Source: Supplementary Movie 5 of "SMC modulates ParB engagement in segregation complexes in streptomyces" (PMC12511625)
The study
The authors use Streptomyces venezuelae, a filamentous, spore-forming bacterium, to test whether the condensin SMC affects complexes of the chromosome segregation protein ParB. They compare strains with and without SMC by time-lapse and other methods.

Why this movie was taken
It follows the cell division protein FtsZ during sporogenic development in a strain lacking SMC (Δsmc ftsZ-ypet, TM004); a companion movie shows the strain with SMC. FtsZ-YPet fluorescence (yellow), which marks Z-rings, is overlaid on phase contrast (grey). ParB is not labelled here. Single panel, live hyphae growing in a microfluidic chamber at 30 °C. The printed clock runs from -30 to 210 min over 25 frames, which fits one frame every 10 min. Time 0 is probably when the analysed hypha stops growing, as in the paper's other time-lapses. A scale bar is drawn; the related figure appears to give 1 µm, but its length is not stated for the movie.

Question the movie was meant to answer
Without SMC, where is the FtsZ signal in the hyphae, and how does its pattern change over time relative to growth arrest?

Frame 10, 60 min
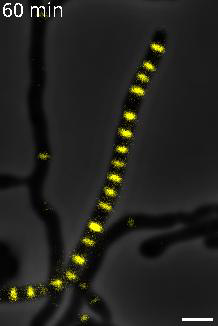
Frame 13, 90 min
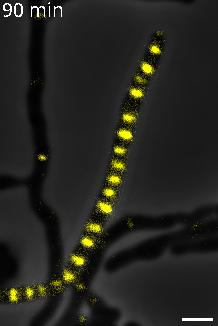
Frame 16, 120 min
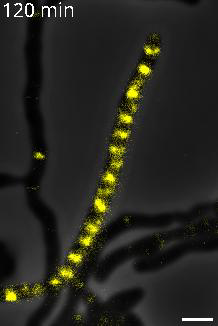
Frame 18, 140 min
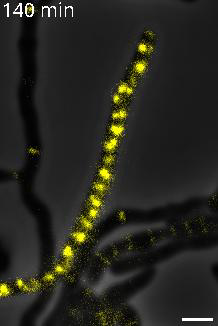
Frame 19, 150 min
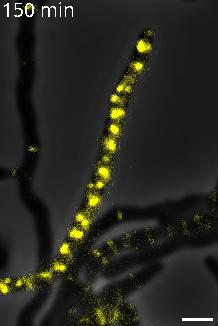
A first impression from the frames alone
Site loss approximates an every-other-ring pattern, roughly doubling the ladder period in the distal half only. Seen: after allowing for field drift, sites 3, 6 and 8 of the 60 min ladder are missing at 210 min, and 10 is very weak, while 2, 4, 5, 7, 9 and 11 remain. The gap between 4 and 5 was already wide at 60 min. The surviving neighbours from site 2 to site 9 are therefore roughly one scale bar apart, where the close early rings were about half a scale bar apart. The basal sites 12-15 are all kept. The notes describe general coarsening; this alternate pattern and its distal restriction are more specific. Inference: neighbouring rings may compete for FtsZ with a preferred range, so that a ring between two stronger ones loses. Alternatively, rings may finish septation and disassemble at different times. With one hypha and three clear losses, chance is possible, and the hypha with SMC also loses sites.

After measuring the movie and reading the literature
Late division-ring loss is patchy, not every-other
In one filament of a spore-forming bacterium, 5 or 6 of 14 division rings faded over about three hours, but they were not reliably every second ring, were not confined to the tip half, and a filament that has SMC lost rings in the same patchy way.

When this filament stops growing it lays down a ladder of FtsZ rings that will cut it into spores. The first reader saw every second ring vanish in the tip half, as if the ladder doubled its period. The decisive tests, many Δsmc hyphae and a septum label, cannot be run on these movies.

I straightened the hypha in each frame and followed 14 ring sites. Sites 3, 6 and 8 do fade, while 2, 4, 5, 7 and 9 persist. The rest does not hold. In all, 5-6 of 14 sites are lost: 2 of 7 in the distal half and 3-4 of 7 in the basal half, including adjacent sites 10 and 11. Adjacent losses are not significantly rarer than chance (P 0.13-0.54), and three non-adjacent losses among ten sites arise by luck 47% of the time. Nor is it one reorganisation: site 3 dims at 70 min and flickers back, site 8 weakens from about 120, and site 6 is bright until 170.

The SMC-containing hypha of Movie 4 loses 5-6 of 15 sites, again with an adjacent pair. Movie 1 loses only 2 of 17. So patchy loss can occur with SMC; rates cannot be compared from one hypha each.

The simplest account is staggered ring turnover. The paper plots ladder disappearance near 100 min in Δsmc and septa at 147 ± 32 min, and every lost site but 3 goes at or after about 120 min. Rings weaker at 60-70 min ended weaker (rho 0.68), and early weakness went with crowding (rho 0.70), tested in this hypha only. Whether septa were complete at the lost sites is untested.

The competition idea survives only as a lead. Adjacent rings tend to change in opposite directions in three hyphae (33 of 43 pairs; correlations -0.29, -0.30, -0.37). Against it, in this movie the fixed-window value is inside the simulated range, floor subtraction gives -0.10, the changes largely reverse one frame later, and 2.5 px position jitter can mimic much of the effect.

The source paper shows this hypha in Supplementary Fig. 5B but measures only ladder appearance and disappearance. The nearest known result, from the same group and strain, is more variable ring intensity in Δsmc (PMC8410768). Searches found no report on order of loss or exchange between neighbouring rings in Streptomyces ladders.

Verdict: patchy ring loss is real and mostly expected; the every-other, tip-only pattern is not established.

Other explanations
1) Neighbouring rings compete for FtsZ, so losers tend to be non-adjacent.
For: adjacent changes negative in 8 of 13, 12 of 14 and 13 of 16 pairs; site 3 sits in the tightest spacing.
Against: adjacent losses occur (10-11 here, 9-10 in Movie 4); spacing against late contrast is only rho 0.38, P 0.23; pair correlation does not strengthen consistently with closeness (r with gap 0.39, 0.15, -0.20); in this movie the fixed-window value -0.19 has P 0.06 and lies in the simulated range, and at two-frame steps P is 0.25.
As a contributor about 30%; as a cause of true period doubling about 7%.

2) Chance and choice of stretch: about 85% as the account of the alternating look; part of the main explanation.

3) SMC loss destabilises rings. PMC8410768 reports more variable ring intensity in Δsmc over 25-30 hyphae. It may add, but one SMC hypha shows the same kind of loss. One hypha per strain cannot compare rates. As sole cause about 5%.

4) Focus, bending or projection. The hypha bends late (curvature peaks near 69, 131 and 152 px at 210 min) and constricted rings become dots. This could produce flickers, and also part of the neighbour anticorrelation. About 15% for the losses.

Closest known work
Nearest: PMC8410768 (opened by passages). Same group, same strains (MD100, TM004): Z-ring intensity varies more along the hypha in smc mutants, read as lowered ring stability, with kymographs and standard deviations over 25-30 hyphae. Same: uneven ring intensity during maturation. Differs: no order of loss or neighbour relation in the passages read; its kymograph figure could not be viewed here and may show similar losses.

PMC7968930 (opened by passages): FtsZ-YPet kymographs in S. venezuelae, with constriction and rising fluorescence, then disassembly; it cites Schlimpert 2017 (not found in my searches, not opened) for assembled rings destabilising in ΔdynAB. Same: ring life cycle and loss. Differs: no alternation or neighbour test in the passages read.

PMC4852455 (opened by passages): wild-type ring lifetime 84 ± 26 min, disappearance about 63 min before spore separation. Differs: per-hypha timing only.

Left as new: only the unproven tendency of adjacent rings to change in opposite directions. Searches 26, 35 and 38 found nothing on this in Streptomyces ladders.

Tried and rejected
First straightening ran into a neighbouring hypha in frames 7-15; redone, though frames 9 and 11 still stray at the last sites. Alternation: adjacent-loss counts at several thresholds, sign flips and lag-1 correlation, none significant in this movie; Movie 4 lag-1 P 0.058.

Measurements against the neighbour seesaw: with local-floor subtraction this movie gives -0.10, within the shuffled range; early frames 9-17 here give -0.12, P 0.32; two-frame steps P 0.25; simulations of independent rings with 2.5 px jitter reach -0.31 to -0.48 at their lower limit, covering the tracked values in all three movies or nearly so; increments reverse in the next frame (self lag -0.26 to -0.45), so the changes are largely transient and partly measurement noise, not lasting transfer. The window-average measure shares signal between windows and is not relied on. Two tracks came within 1 px once in Movie 4. Many variants were tried, so P values are exploratory. Septa could not be read from phase contrast under the overlay and compression.

